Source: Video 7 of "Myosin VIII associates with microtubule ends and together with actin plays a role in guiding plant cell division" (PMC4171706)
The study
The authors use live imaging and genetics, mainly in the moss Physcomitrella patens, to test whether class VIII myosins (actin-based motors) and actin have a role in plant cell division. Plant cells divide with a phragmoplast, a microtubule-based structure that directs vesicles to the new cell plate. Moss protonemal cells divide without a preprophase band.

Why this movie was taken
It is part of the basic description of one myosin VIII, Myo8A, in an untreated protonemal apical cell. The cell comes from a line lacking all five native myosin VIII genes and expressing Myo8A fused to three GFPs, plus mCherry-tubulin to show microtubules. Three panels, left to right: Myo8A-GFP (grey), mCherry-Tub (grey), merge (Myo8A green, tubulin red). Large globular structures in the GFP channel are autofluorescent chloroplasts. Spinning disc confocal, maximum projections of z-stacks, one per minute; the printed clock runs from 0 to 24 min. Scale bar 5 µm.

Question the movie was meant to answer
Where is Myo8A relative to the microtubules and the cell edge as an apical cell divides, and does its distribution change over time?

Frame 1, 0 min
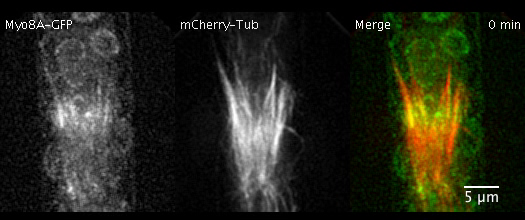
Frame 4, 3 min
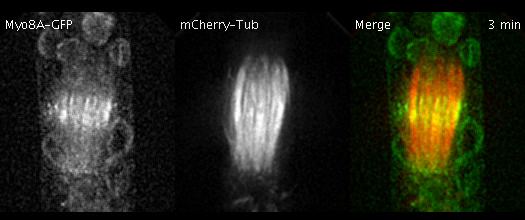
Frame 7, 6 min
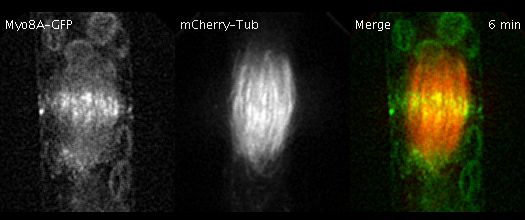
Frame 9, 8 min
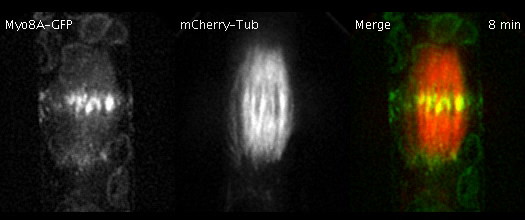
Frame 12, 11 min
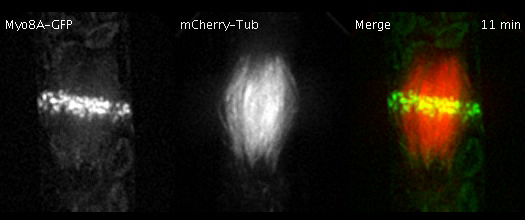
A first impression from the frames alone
Peripheral microtubule bundles bow outward and form a vertex at midzone level, pointing at cortical Myo8A. Seen: a separate bowed bundle lies off one flank at 4 min. At 5 and 7 min thin flank bundles look angular, with the vertex level with the Myo8A band and facing the edge spots. Smoother bows follow at 9-11 min. Inference: an outward kink at the plus-end overlap suggests pairs of antiparallel microtubules tethered or pulled toward the cortex at their midzone, before the main array expands. It could also be microtubules nucleated at an angle and zippered there. This may be a direct view of the link by which edge Myo8A captures microtubules.

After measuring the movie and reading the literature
Spindle-edge kinks are real; myosin pulling unproven
In one dividing moss cell, thin microtubule bundles at the side of the spindle bow or bend towards the cell edge, but similar bends were seen later in division in one cell with no myosin VIII, so the bends by themselves do not show that this myosin is pulling.

As a moss cell divides, its spindle turns into the phragmoplast that builds the new wall. The first reader saw thin microtubule bundles at the side of this structure bending towards spots of Myo8A at the cell edge and suggested that Myo8A captures them.

The test that would decide this could not be made: apical cells with and without myosin VIII, compared at the same stage. The only null movie is one branching cell, and its clear vertices come later in division.

The bundles themselves are real in this one cell. A bowed bundle lies on the left flank at 4 min and angular ones at 5 and 7 min, bowing out by about 1-2 um. Sharpness is weaker than it looks: a bent line beats a smooth curve in 2 of 14 flank outlines in the frames named, and only ties at the clearest vertex. The vertices lie 0.9-1.7 um from the Myo8A band along the spindle, and the nearest bright spots are 1.0-1.4 um further out. Array length and the authors' wording suggest that 4-7 min is late spindle, not phragmoplast.

Other movies help only in part. The null cell shows vertices pointing at the wall at 318 s and 486-516 s, and the wild-type cell at 83 and 338 s, all in single planes. Myosin VIII is therefore not required for such shapes in that one cell at that stage. But automatic fits support only one of the three null vertices and neither wild-type one. In the earlier null spindle there are separate bowed bundles, but no clean vertex. With latrunculin B, vertices appear after anaphase, while before it bent outlines were 1 of 16, against 4 of 14 here. That difference leans towards an actin role, from one cell each.

The simplest account is geometrical: bundles from opposite halves meet at an angle where the barrel is widest, then join the main array. Polarity and force are untested, and projection of bundles at different depths could still explain the two kinked frames.

The paper covers most of this. It reports peripheral microtubules with Myo8A at their ends, focused to the midzone with the help of actin, shows them meeting actin filaments (Fig. 9C), and draws them bowed near cortical Myo8A. It prints the 4-min bow but not the kinked frames. What remains is a small observation: brief kinks before cytokinesis, whose dependence on myosin VIII is open.

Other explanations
1. Myo8A/actin pulls the overlap outwards. For: GFP spots 1.0-1.4 um outside the vertices; the paper's model; before anaphase onset, V-better outlines were 4 of 14 here (frames 2-8) versus 1 of 16 with LatB (frames 2-9, only frame 7 right, 0.56 vs 0.69), which is in the direction this rival predicts, though one cell each and different spindle widths. Against: vertices in 1 null cell later; LatB vertices after anaphase (frames 13 and 14 left); little Lifeact signal while Myo8A is on the spindle. Probability 0.12 for frames 6 and 8.
2. Bundles at different depths crossing in projection. For: this movie is a maximum projection of z-stacks. Against: single-plane Videos 9 and 10 show vertices, but that does not settle frames 6 and 8. 0.12.
3. Another cortical attachment or microtubules growing to the wall. For: overshoot towards the wall in the null at 486 s. Against: no marker. 0.1.
4. Organelle crowding. For: a chloroplast lies under one arm in Video 9 at 83 s. Not tested. 0.06.

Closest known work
PMC4171706 (opened; the nearest): same cell, same proteins and same proposed link between peripheral microtubules, actin and cortical Myo8A. Left over: short-lived flank kinks already in the late spindle, and the uncommented later vertices in its own null movie. 
PMC5371999 (opened, passages): review; barrel-shaped plant spindle, phragmoplast as antiparallel array interdigitated in the middle. No flank vertex in the passages read. 
PMC9072379 (opened, passages): actin-dependent spindle motility in a moss TPX2 mutant; no flank kinks in the passages read. 
PMC6533735 (not opened, search opening only): fission yeast microtubules meet obliquely then align antiparallel; same geometry, other organism. 
PMC5845649, PMC6120957 (not opened, search openings only): interpolar bundles and curved bundles in human spindles.

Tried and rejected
Ridge tracing jumped between bundles in frames 6, 10 and 11 and was dropped. It also failed to favour a kink in frame 8 left (V 1.85 vs cubic 1.84). Automatic outlines in Videos 9 and 10 include strands (rms often 2-5 px), and did not support most vertices named by eye. My first draft said the null fails the finding's main control; the staging check shows the null vertices are later and in a branching cell, so I withdrew that and changed 'not supported' to 'cannot tell'. The first draft also said LatB vertices come only after anaphase; frame 7 right is an exception.

